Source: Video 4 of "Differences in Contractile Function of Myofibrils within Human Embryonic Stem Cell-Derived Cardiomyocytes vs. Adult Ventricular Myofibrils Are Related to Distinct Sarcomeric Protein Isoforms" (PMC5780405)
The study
The authors compare force generation and relaxation of myofibrils inside chemically demembranated human embryonic stem cell-derived cardiomyocytes with those of myofibrils from adult human donor ventricles (hvMFs), using the same micromechanical setup, and analyse their sarcomeric proteins.

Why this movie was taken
It is the adult ventricular example. One small demembranated hvMFs bundle, not immunostained, is filmed in bright field at 15 °C (label "hvMFs"; no fluorescent marker). It is mounted between the tips of a stiff needle (left) and a force probe (right). In the protocol, bundles are pre-stretched in relaxing solution to a sarcomere length of 2.3 µm; laminar flows of relaxing or Ca2+-activating solution are exchanged within about 10 ms by moving a micropipette, and quick length release-restretch steps may be applied. Whether this bundle had PKA treatment is not stated. Single panel; scale bar 10.011 µm; no clock printed and frame interval not given; about half of the frames are duplicates.

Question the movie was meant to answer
How do the bundle and its sarcomeres change in length and pattern over time as the solution is switched, and do all sarcomeres behave alike?

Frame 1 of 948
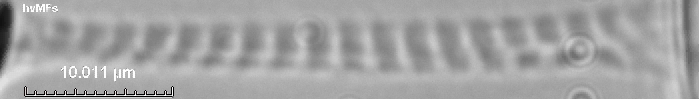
The specimen is a small bundle of adult human ventricular myofibrils, stripped of membranes, so the bathing solution rather than the cell's own Ca2+ handling sets its state. Its sarcomeres are linked in series, each with myosin thick filaments interdigitating with actin thin filaments anchored at Z-discs, and titin acting as a spring. Ca2+ binding to troponin C lets tropomyosin shift and myosin heads attach and pull; when Ca2+ is removed, the heads detach and the thin filaments switch off again. The needle holds one end and the compliant probe reports force at the other, so active sarcomeres can shorten mainly by bending the probe or by stretching weaker neighbours and the attachments.

The bundle now looks relaxed and lightly stretched: wide dark bands, probably the myosin-containing A-bands, alternate with clear paler I-band regions, repeating about every 2.2 µm by the scale bar, close to the 2.3 µm preset. About 18 sarcomeres can be followed along the roughly 45 µm span. At least two myofibrils lie side by side, a thick one and a thinner strand beneath it. Their striations are well aligned mid-bundle but slanted or split toward the probe, and blurred at both attachments, where sarcomeres may be damaged or more compliant. A single frame cannot exclude slight activation.

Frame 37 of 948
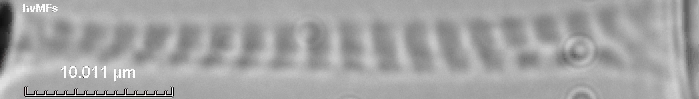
The bundle holds a mechanical steady state: every sarcomere that can be followed keeps its length, its band pattern and its place in the series, and neither the needle nor the probe end shifts beyond flicker. This strengthens the reading of a relaxed baseline, in which tropomyosin probably blocks most myosin-binding sites and titin carries most of the small resting tension. Stillness alone would also fit a constant, balanced contraction, but the clear I-bands and probe that does not bend make that less likely.

The sarcomeres also show no spontaneous shortening and lengthening, of the kind partially activated cardiac myofibrils can show in other work. The slanted and split striations near the probe persist unchanged, so that misalignment was there before any visible contraction, probably from how the myofibrils were isolated or mounted, and gives a reference for judging later sarcomere differences.

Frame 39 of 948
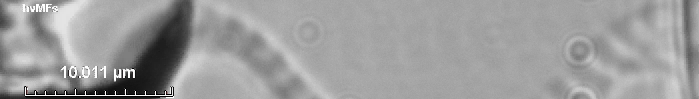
The experimenter has unloaded the bundle: the needle end has moved about 12 µm toward the probe within two frames, far beyond what the sarcomeres take up, so the bundle buckles into a slack arch whose middle leaves the field. This is imposed shortening, not contraction, because the needle itself moves.

Titin recoil could shorten the roughly 18 sarcomeres from 2.2 µm toward a typical slack length near 1.9 µm, absorbing perhaps 5 µm; bending must take up the rest. Bands survive along the curved segment, so the sarcomeres there remain intact. The probe edge barely moves as tension is lost, consistent with low resting force and supporting the relaxed reading. Strongly active sarcomeres would be expected to start taking up the slack, but this frame may be too early to show that.

The segments at both ends curve the same way, suggesting a continuous bundle, though a break in the hidden middle cannot be excluded until it is restretched.

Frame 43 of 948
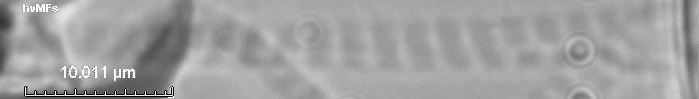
The experimenter has pulled the needle back, restretching the bundle. Its sarcomeres return to a straight series at about 2.2 µm, the same as before release. The arch and the straight bundle overlap because this frame mixes the moments before and after the step; they are not two bundles. With only the two end positions visible, the restretch was probably fast for the camera.

The mid-bundle striations realign and the split ones near the probe reappear, so the sarcomere chain is continuous, which removes the earlier doubt about a hidden break. The brief slack, with a matching return, suggests a release-restretch step, perhaps to find zero force and measure resting, mostly titin-borne tension.

Just before this, while still slack, the arch became slightly shallower. Titin recoil, settling of the bundle or weak cross-bridge pulling could each explain that. No probe bending or narrowing of the I-bands is visible after the restretch, so a relaxed bundle remains likeliest, though the blended image could hide small changes.

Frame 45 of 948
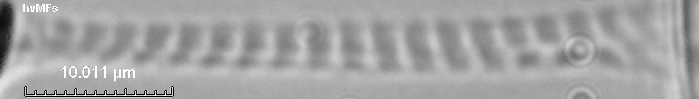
The restretched bundle is now a single straight chain again, with no slack, so the length step is complete and the myofibrils have come through it intact. Individual sarcomeres can be followed from needle to probe, still at roughly 2.2-2.3 µm each, with no A-band missing and no sarcomere obviously collapsed or pulled apart. Such a clean return suggests an elastic response: titin probably re-extended as the ends separated, while Z-disc and M-band links kept the filaments in register.

The thinner lower strand also straightens alongside the thick one, and its bands remain slightly offset toward the needle end. The split near the probe is unchanged, so the step neither created nor repaired the misalignment.

With the blended image gone, the I-bands are clearly open and the probe has not visibly bent, supporting a relaxed bundle. Force redeveloping with little sarcomere shortening cannot be excluded without the force trace, nor can small differences between sarcomeres at this resolution.

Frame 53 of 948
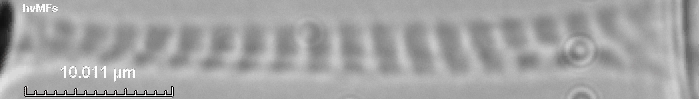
The bundle rests after the restretch and is then disturbed at the very end of this interval, probably by the switch to Ca2+ solution. Through frame 51 every traceable sarcomere keeps its length of about 2.2-2.3 µm, its open I-bands and its place, and the probe stays at its resting position. This absence of change weakens the idea that force was redeveloping with the step: many cross-bridges re-forming and pulling would bend the compliant probe.

The bundle also shows no slow creep. Titin is viscoelastic, and in other work its tension relaxes after a stretch, but with the ends held fixed this stress relaxation could occur without visible length change.

At frame 53 the stillness breaks. The whole bundle is pushed sideways by about 0.1-0.2 µm at its middle, the probe jumps about 0.02-0.03 µm toward the needle, and the end regions begin to pull in by a few hundredths of a micrometre. A sideways push is what a new solution stream would give, so the switch is probably visible here through its flow. The probe jump could be flow or the first force. The offset lower strand and split striations near the probe are otherwise unchanged.

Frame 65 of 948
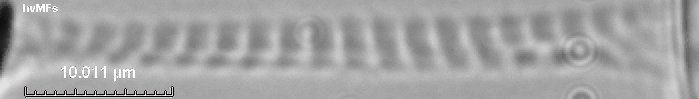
The bundle is contracting: its sarcomeres pull in from both ends and the probe bends toward the needle, so force is now rising. From the needle-side third the striations move about 0.4-0.6 µm toward the probe. Those near the probe move about 0.2-0.5 µm the other way, while mid-bundle stays nearly still. The sarcomeres between have shortened by about 3% on average.

The probe has bent by about 0.05-0.08 µm from rest, around 40% of it in its first small jump, which may be flow; the rest built up gradually. The bundle had sagged sideways at rest; its middle now swings back about 0.5 µm and the chain straightens, as a string does when tightened. The needle hardly moves, so the shortening is not imposed. The most terminal sarcomeres and the attachments must stretch to pay for it, since the probe yields far less than the sarcomeres shorten.

Probably Ca2+ has reached troponin, so tropomyosin shifts and myosin heads attach and pull. The movement starts from full rest and directly follows the sideways push, so delayed redevelopment after the restretch or passive redistribution is now unlikely.

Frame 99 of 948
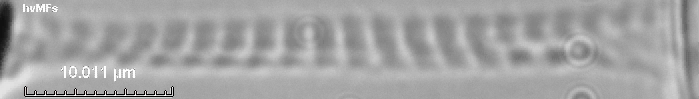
The sarcomeres keep pulling in and force keeps rising, now more slowly, as a chain of unequal sarcomeres works against nearly fixed ends. The needle-side third slides another 0.7-0.8 µm toward the probe, fastest early in the interval but still moving at its end. Probe-side striations move 0.3-0.8 µm the other way, most for those nearest the probe. Mid-bundle sarcomeres hold position, so the central chain has lost roughly another 4%, reaching about 2.1 µm on average.

The probe bends farther, to about 0.1 µm from rest, so attached cross-bridges are making more force rather than simply rearranging length. A passive redistribution would not load the probe in this way. The probe still yields much less than the sarcomeres shorten, so weaker terminal sarcomeres and the attachments must lengthen at both ends.

I-bands remain open. Shortening is shared among the central sarcomeres rather than confined to one, and the thinner strand moves with the thick one, suggesting mechanical coupling or simultaneous activation.

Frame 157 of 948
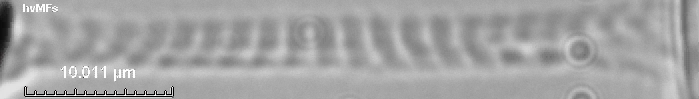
The central sarcomeres go on shortening from both sides while force climbs more gently toward its plateau. The needle-side third slides roughly another 0.5-0.75 µm toward mid-bundle. The striations near the probe move 0.5-1.0 µm the other way, most in the thick strand. With the middle almost still, the central sarcomeres lose roughly another 4-5% and now average about 2.0 µm.

The probe bends only slightly more, reaching close to 90% of its final deflection. Sarcomeres are therefore still sliding by about as much as before while force rises less. Cross-bridges in the stronger central sarcomeres probably keep cycling while weaker or damaged end sarcomeres, or the attachments themselves, creep under the load. Most of the length is given up there, since the probe moves by only a few hundredths of a micrometre.

I-bands on the needle side are fainter, consistent with shortening or greater misalignment, though a focus change could contribute. Shortening remains distributed, with no single sarcomere collapsing.

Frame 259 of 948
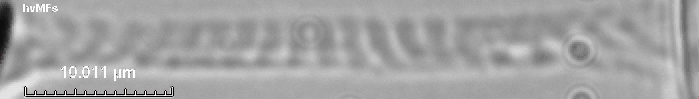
The bundle keeps contracting slowly as force levels off, and its sarcomeres become more unequal: the centre shortens while a sarcomere near the probe begins to lengthen. The needle-side third creeps about 0.4-0.7 µm toward mid-bundle. Probe-side striations move about 0.5-0.6 µm the other way in the lower strand and up to 1.2 µm in the thick one. The central chain loses roughly another 4%, to about 1.9 µm on average, while the probe bends hardly any farther.

In the lower strand near the probe, the two conspicuous A-bands do not travel equally. Their spacing grows from about 2.5 to 2.7 µm as the pale region between them widens. This places some of the yielding in an identifiable sarcomere, but only a small part: most is still in the terminal regions beside needle and probe. Probably its cross-bridges cannot hold the load that stronger neighbours generate, so its filaments slide apart and titin takes up more tension.

The thick strand loses clear I-bands beside it and toward the needle. Neighbouring myofibrils sliding out of register probably blur the pattern, although local shortening or defocus could contribute. Force that stays high while sarcomeres slide fits sustained activation.

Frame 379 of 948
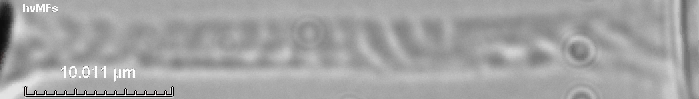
The bundle is approaching a mechanical balance without having become uniform. The probe stays bent at an almost constant position, so force is steady, while the sarcomeres slide ever more slowly. Needle-side striations shift another 0.2-0.4 µm toward mid-bundle and those near the probe about 0.2-0.6 µm the other way, mostly early in the interval. Central sarcomeres now average about 1.9 µm, roughly 15% shorter than at rest and close to titin's typical slack length, so titin there should carry little tension and cross-bridges most of the load.

In the lower strand, the A-band nearer mid-bundle again travels slightly farther than its probe-side neighbour, widening their spacing by about 0.1 µm, to roughly 2.8 µm. The yielding therefore slows rather than running away. Titin strain in that lengthening sarcomere, together with its remaining cross-bridges, is probably coming to match its neighbours' pull.

The thick strand's I-bands fade further on the needle side, where slight shortening and loss of register between myofibrils probably combine. The I-bands show no broad reopening, and neither chain nor probe springs back, so nothing suggests relaxation has begun.

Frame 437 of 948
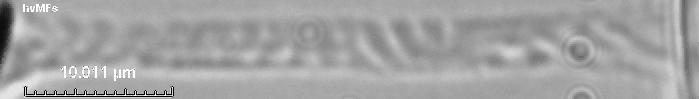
The bundle has reached a mechanical plateau while its sarcomeres remain unequal. Striations on the needle side, mid-bundle and near the probe shift by at most about 0.1 µm, so the earlier creep has essentially stopped. The probe stays bent about 0.15 µm toward the needle from its resting place, so the stillness is a held contraction and not rest.

In the lower strand, the lengthened sarcomere neither yields further nor recovers: its two A-bands stay about 2.8 µm apart, while central sarcomeres average about 1.9 µm. Sarcomeres in series within one strand must carry about the same force, apart from load shared sideways. The long one probably does so with more titin strain and fewer or weaker cross-bridges, while its shorter neighbours rely more on active pull.

Probably Ca2+ is still bound and myosin heads keep cycling and using ATP without net filament sliding. A lasting passive rearrangement without force would not keep the probe bent. Rigor-like attachment could, so the stillness by itself does not prove cycling.

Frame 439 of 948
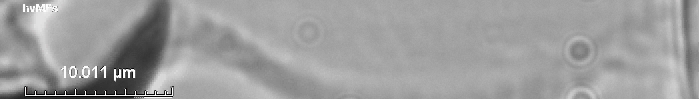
The experimenter has unloaded the bundle a second time. The needle jumps roughly 10-11 µm toward the probe within two frames, ending the plateau, and the myofibrils buckle toward the edge of the field. This shortening is imposed, so it is not relaxation or a sudden contraction.

The probe now springs back by about 0.1-0.13 µm, recovering most of its plateau bend. In the first release it recoiled by only about 0.02 µm. The plateau therefore carried several times the resting tension, which is direct evidence that the sarcomeres were producing active force.

Release drops the load on the myosin heads to near zero. Attached heads would be carried through their stroke and many would detach, while the rest could slide the filaments at nearly unloaded speed. In other work, such a release and restretch is used to measure how fast cross-bridges rebuild force, the likely purpose here. The bundle is still slack, so active shortening has not yet absorbed the step. With mid-bundle hidden, its continuity and the fate of the overstretched sarcomere await restretch.

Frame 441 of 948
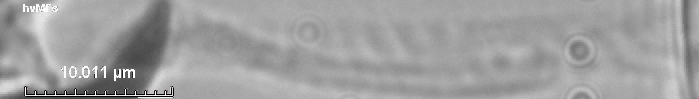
The sarcomeres are now taking up the slack themselves, the clearest sign so far that the bundle is Ca2+-activated. The needle stays at its advanced position, yet the bundle rises back into the field and flattens into a shallow curve, mostly within a single frame. In the first slack the arch became only slightly shallower, so the two releases behave differently, supporting a relaxed bundle then and an active one now.

The remaining curve implies a contour of very roughly 36-38 µm, suggesting average sarcomere lengths below titin's typical slack length of about 1.9 µm. Titin recoil alone should not reach that, so myosin heads are probably cycling against almost no load and drawing the thin filaments inward quickly.

Faint slanted striations and two dark bands overlie the curve near the straight bundle's earlier position; these may be a blend with the start of restretch, so sarcomere lengths and the fate of the overstretched one remain uncertain.

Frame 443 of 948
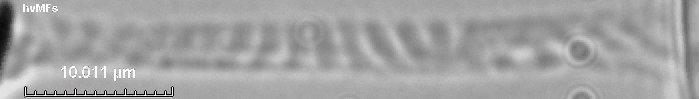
The experimenter has pulled the needle back to its starting position, ending the second release and restretching the bundle into one straight chain. Its striations run from needle to probe without a visible break, so the myofibrils survived both the unloading and a restretch that probably tore many re-attached myosin heads from actin. The probe has returned close to its unloaded position, so force is low just after the restretch and has to be rebuilt.

The uneven pattern returns only in part. Needle-side striations lie about 0.7-1 µm nearer the needle than on the plateau, and probe-side ones up to about 0.9 µm nearer the probe. The central sarcomeres are therefore longer, about 1.9-2.05 µm, and the strained terminal regions shorter. With most of the pull gone, those ends have recoiled elastically. The lower strand's long sarcomere is the exception: its A-bands are again about 2.8 µm apart across a wide pale gap. It was not reset by unloading, which suggests lasting slippage or a persistently compliant sarcomere rather than strain set by force alone.

The faint bands seen during the slack match these positions, supporting a blend with the restretch.

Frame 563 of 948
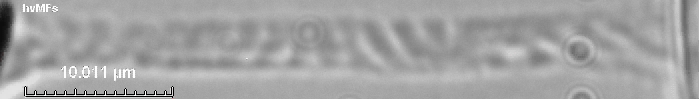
The sarcomeres rebuild force after the restretch and pull themselves back toward the plateau pattern. The probe bends steadily toward the needle again, recovering about 0.06 µm, fastest at first. Needle-side striations slide about 0.5-0.9 µm toward mid-bundle and probe-side ones about 0.5-0.7 µm the other way. The central sarcomeres thus shorten again to about 1.9 µm on average, at the expense of the end regions.

Myosin heads torn off by the restretch would re-attach and pull the compliant ends out again, as expected if Ca2+ is still bound to troponin. The first restretch produced neither probe bending nor convergence, which fits a relaxed bundle then. Force rises here over about the same number of frames as in the first contraction. In other work both rates reflect cross-bridge turnover rather than the faster Ca2+ switch (PMC7932984), so attachment and detachment of heads probably set the pace both times. The creeping ends could also slow both rises.

The long sarcomere is carried along at about 2.8-2.9 µm, neither recovering nor yielding clearly further, so its difference persists through the second contraction.

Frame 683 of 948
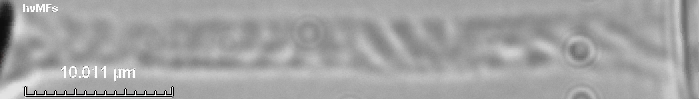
The sarcomeres complete their readjustment and settle on a second force plateau. The probe bends only slightly farther and then holds, at about 85% of its deflection on the first plateau. Both flanks still creep a little: needle-side striations by up to about 0.2 µm and probe-side ones by about 0.1-0.3 µm toward mid-bundle, mostly before about frame 620. The needle holds position.

The long sarcomere's two A-bands move nearly together and stay about 2.8 µm apart, so it is carried along rather than yielding further. The give lies closer to the ends, in terminal sarcomeres or the attachments, while central sarcomeres shorten very slightly. Titin strain within the long sarcomere, plus any remaining cross-bridges, seems sufficient to match its neighbours' pull.

With Ca2+ probably still bound to troponin, myosin heads would be cycling at steady force with almost no net sliding. The slightly lower plateau could come from some loss of function, or from end regions already drawn out and slipping. The same sarcomere stays long in both contractions. Skeletal myofibrils likewise return to nearly the same individual sarcomere lengths on repeated activation (PMC10808998).

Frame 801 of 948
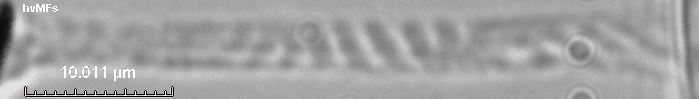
The bundle relaxes in two stages, first losing force while its sarcomeres hold, then giving way. Up to frame 783 force and pattern stay on the second plateau. At frame 785 the probe jumps back about 0.025 µm, probably from the flow change at a solution switch, as at activation. For the next few frames it drifts back slowly while striations hardly move. Then, from about frames 793-795, mid-bundle sarcomeres suddenly lengthen and the probe swings back, so that by frame 801 roughly 85-90% of its bend is gone.

The middle sarcomeres go from about 1.9 to 2.2 µm and their I-bands reopen as clear slanted stripes. Needle-side bands move about 0.4-0.7 µm toward the needle and probe-side ones about 0.5-0.8 µm toward the probe, reversing the earlier convergence.

Probably Ca2+ has been washed away: troponin releases it, tropomyosin blocks actin again and heads detach without being replaced. In other work myofibrils relax with a slow phase in which sarcomeres stay isometric, then a fast phase begun by the give of a few weaker sarcomeres (PMC7932984), and this bundle does the same. The long lower-strand sarcomere still measures about 2.8 µm, moving bodily toward the probe. Needle-side bands remain faint, so relaxation is uneven.

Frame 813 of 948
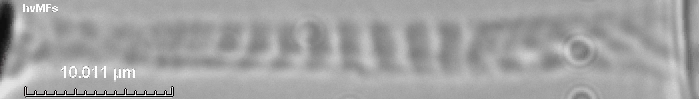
The sarcomeres continue to relax, and parallel parts of the bundle come back into register. Mid-bundle I-bands stand nearly upright by about frame 809. Their lower ends move roughly 0.5 µm toward the needle while the upper ends move about 0.3 µm toward the probe, so the slant at frame 801 was probably transient shear between neighbouring myofibrils relaxing at different times. Elastic titin and the links between Z-discs could draw them back into line once opposing cross-bridges detach.

I-bands open next in the sarcomeres flanking the middle: several toward the needle, one after another, and one or two toward the probe. Spacing on the needle side is still about 1.9-2.0 µm against 2.2 µm mid-bundle. This suggests that relaxation is advancing sarcomere by sarcomere outward, though regained alignment alone could sharpen the bands.

Near the probe, the lower strand's two A-bands both slide about 0.5 µm toward the probe, keeping their spacing near 2.8 µm, so the long sarcomere is carried rather than recoiling. The probe covers the last of its way back to rest, so force is nearly gone while lengths are still changing. The needle-side third remains blurred, although its bands already shift about 0.5-0.8 µm toward the needle.

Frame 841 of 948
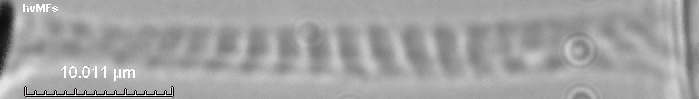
The sarcomeres keep relaxing, and relaxation spreads outward into the parts that lagged on both sides. The blurred needle-side pattern opens first at the border of the clear mid-bundle, by about frames 822-829. Faint slanted stripes then emerge in the next few sarcomeres toward the needle by frames 832-841. On the probe side, the thick strand's bands above the long sarcomere reappear by about frames 827-837. Needle-side bands drift about 0.5-0.8 µm toward the needle and thick-strand bands near the probe up to about 0.9 µm toward the probe, which supports real re-lengthening as well as regained alignment.

Myosin heads are probably detaching from these last sarcomeres, letting the stretched terminal regions recoil elastically and draw them out. The needle-side stripes remain slanted and closely spaced, so neighbouring myofibrils are probably still out of register.

The lower strand's long sarcomere now shortens slightly, from about 2.8 to 2.7 µm, its first visible recoil. The bundle also sags sideways again, as at rest, because tension no longer pulls it straight. The probe is already back at its resting position, so this slower movement redistributes length at very low force, fitting a passive, viscoelastic late phase.

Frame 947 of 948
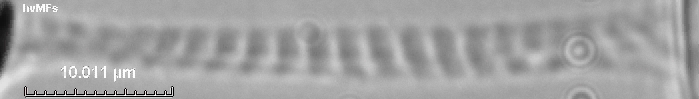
The bundle is settling into a new resting state, with only slow creep left. Mid-bundle sarcomeres nearly hold position, and needle and probe stay still. The outer sarcomeres still drift about 0.2-0.5 µm toward their nearer end through the interval, and stripes on both flanks go on sharpening. Force is at its resting level, so this is probably passive, viscoelastic recovery, with most myosin heads detached and titin and the attachments sharing the remaining tension.

The rest pattern is not the starting one. Mid-bundle sarcomeres sit near 2.1-2.2 µm, the needle-side ones nearer 2.0 µm, and the lower strand's long sarcomere near 2.7 µm rather than its initial 2.5 µm. The outermost followed bands lie about 1 µm farther from the needle and 1-2 µm farther from the probe than at the start. The bundle also sags sideways more than it did, and the probe rests slightly farther from the needle, both consistent with a slacker chain.

Contraction probably left lasting slippage or yielding in the end regions and weak sarcomeres, so the same span is now filled with less stretched central sarcomeres. Residual cross-bridges in the still blurred needle-side third cannot be excluded. The sarcomeres thus differed in both contraction and recovery.

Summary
The bundle's sarcomeres are coupled in series between a fixed needle and a probe that bends only about 0.15 µm, so when some shorten, others or the attachments must lengthen. Through frame 51 the bundle was relaxed, at about 2.2-2.3 µm per sarcomere. It passively survived an imposed release (frame 39) and restretch (frame 43), and the probe recoiled only about 0.02 µm. At frame 53 a sideways push, probably the solution switch, was followed at once by contraction. The probe bent toward the needle, the sagging bundle straightened, and central sarcomeres shortened to about 1.9 µm by frame 379, mostly while the end regions stretched. A force plateau (frame 437) ended in a second release (frame 439), when the probe recoiled about 0.1-0.13 µm and the bundle took up slack (frame 441), the best evidence of active cross-bridges. After restretch (frame 443) force started low and rebuilt over about the same number of frames as at first. It reached about 85% of the first plateau by frame 683. From frame 785 force fell slowly with sarcomeres held. From about frame 793 mid-bundle gave way and force collapsed, probably because Ca2+ removal let heads detach. Lengthening then spread outward to both flanks and was still creeping slightly at the end.

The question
The movie answers it well for lengths and partly for force. Apart from two imposed releases, the bundle kept nearly constant overall length while its sarcomeres redistributed length inside it. They did not behave alike. Central ones shortened by roughly 15%, one near the probe lengthened from about 2.5 to 2.8 µm, and the terminal regions stretched by several micrometres in all. Striations blurred or slanted as parallel myofibrils lost register (compare frames 51, 379 and 563). Relaxation was also uneven: mid-bundle reopened first (frames 797-803), neighbours on both sides later (frames 805-841), and the final pattern differed from the initial one (frames 1 and 947). Probe bending gives the relative course of force, but no calibration or real time is given, so absolute force and rates are unknown. The switches are inferred from flow effects on bundle and probe. Blurred regions hide individual sarcomere lengths.

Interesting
1. One sarcomere near the probe stretched to about 2.8 µm, held that length when force was low just after the restretch, and recoiled only to about 2.7 µm on relaxation. Its filaments may have slipped lastingly, with titin arresting the stretch. I am fairly sure of the behaviour, less of the cause. Repeated activations, titin or Z-disc labelling, and selective titin digestion could test it.

2. Mid-bundle striations took nearly the same slant on both plateaus (frames 379 and 563), then straightened on relaxation. Neighbouring myofibrils may differ stably in strength and shear against elastic lateral links. I am moderately sure, because focus may contribute. Single-myofibril recordings, or disrupting desmin if it survives isolation, would help.

3. Relaxation had a slow phase with held sarcomeres, then a give that began mid-bundle and spread toward both ends, as the two-phase scheme from other work predicts (PMC7932984). The sarcomeres that gave first were in the middle, whereas the regions that had yielded under load were at the ends. Lengthening of one sarcomere could promote detachment in the next, but uneven solution exchange or regained register could mimic a wave. I am fairly sure of the order, unsure of propagation. Reversing the flow direction while tracking labelled Z-discs with calibrated force would separate these, and longer rest would show whether the residual change is permanent.

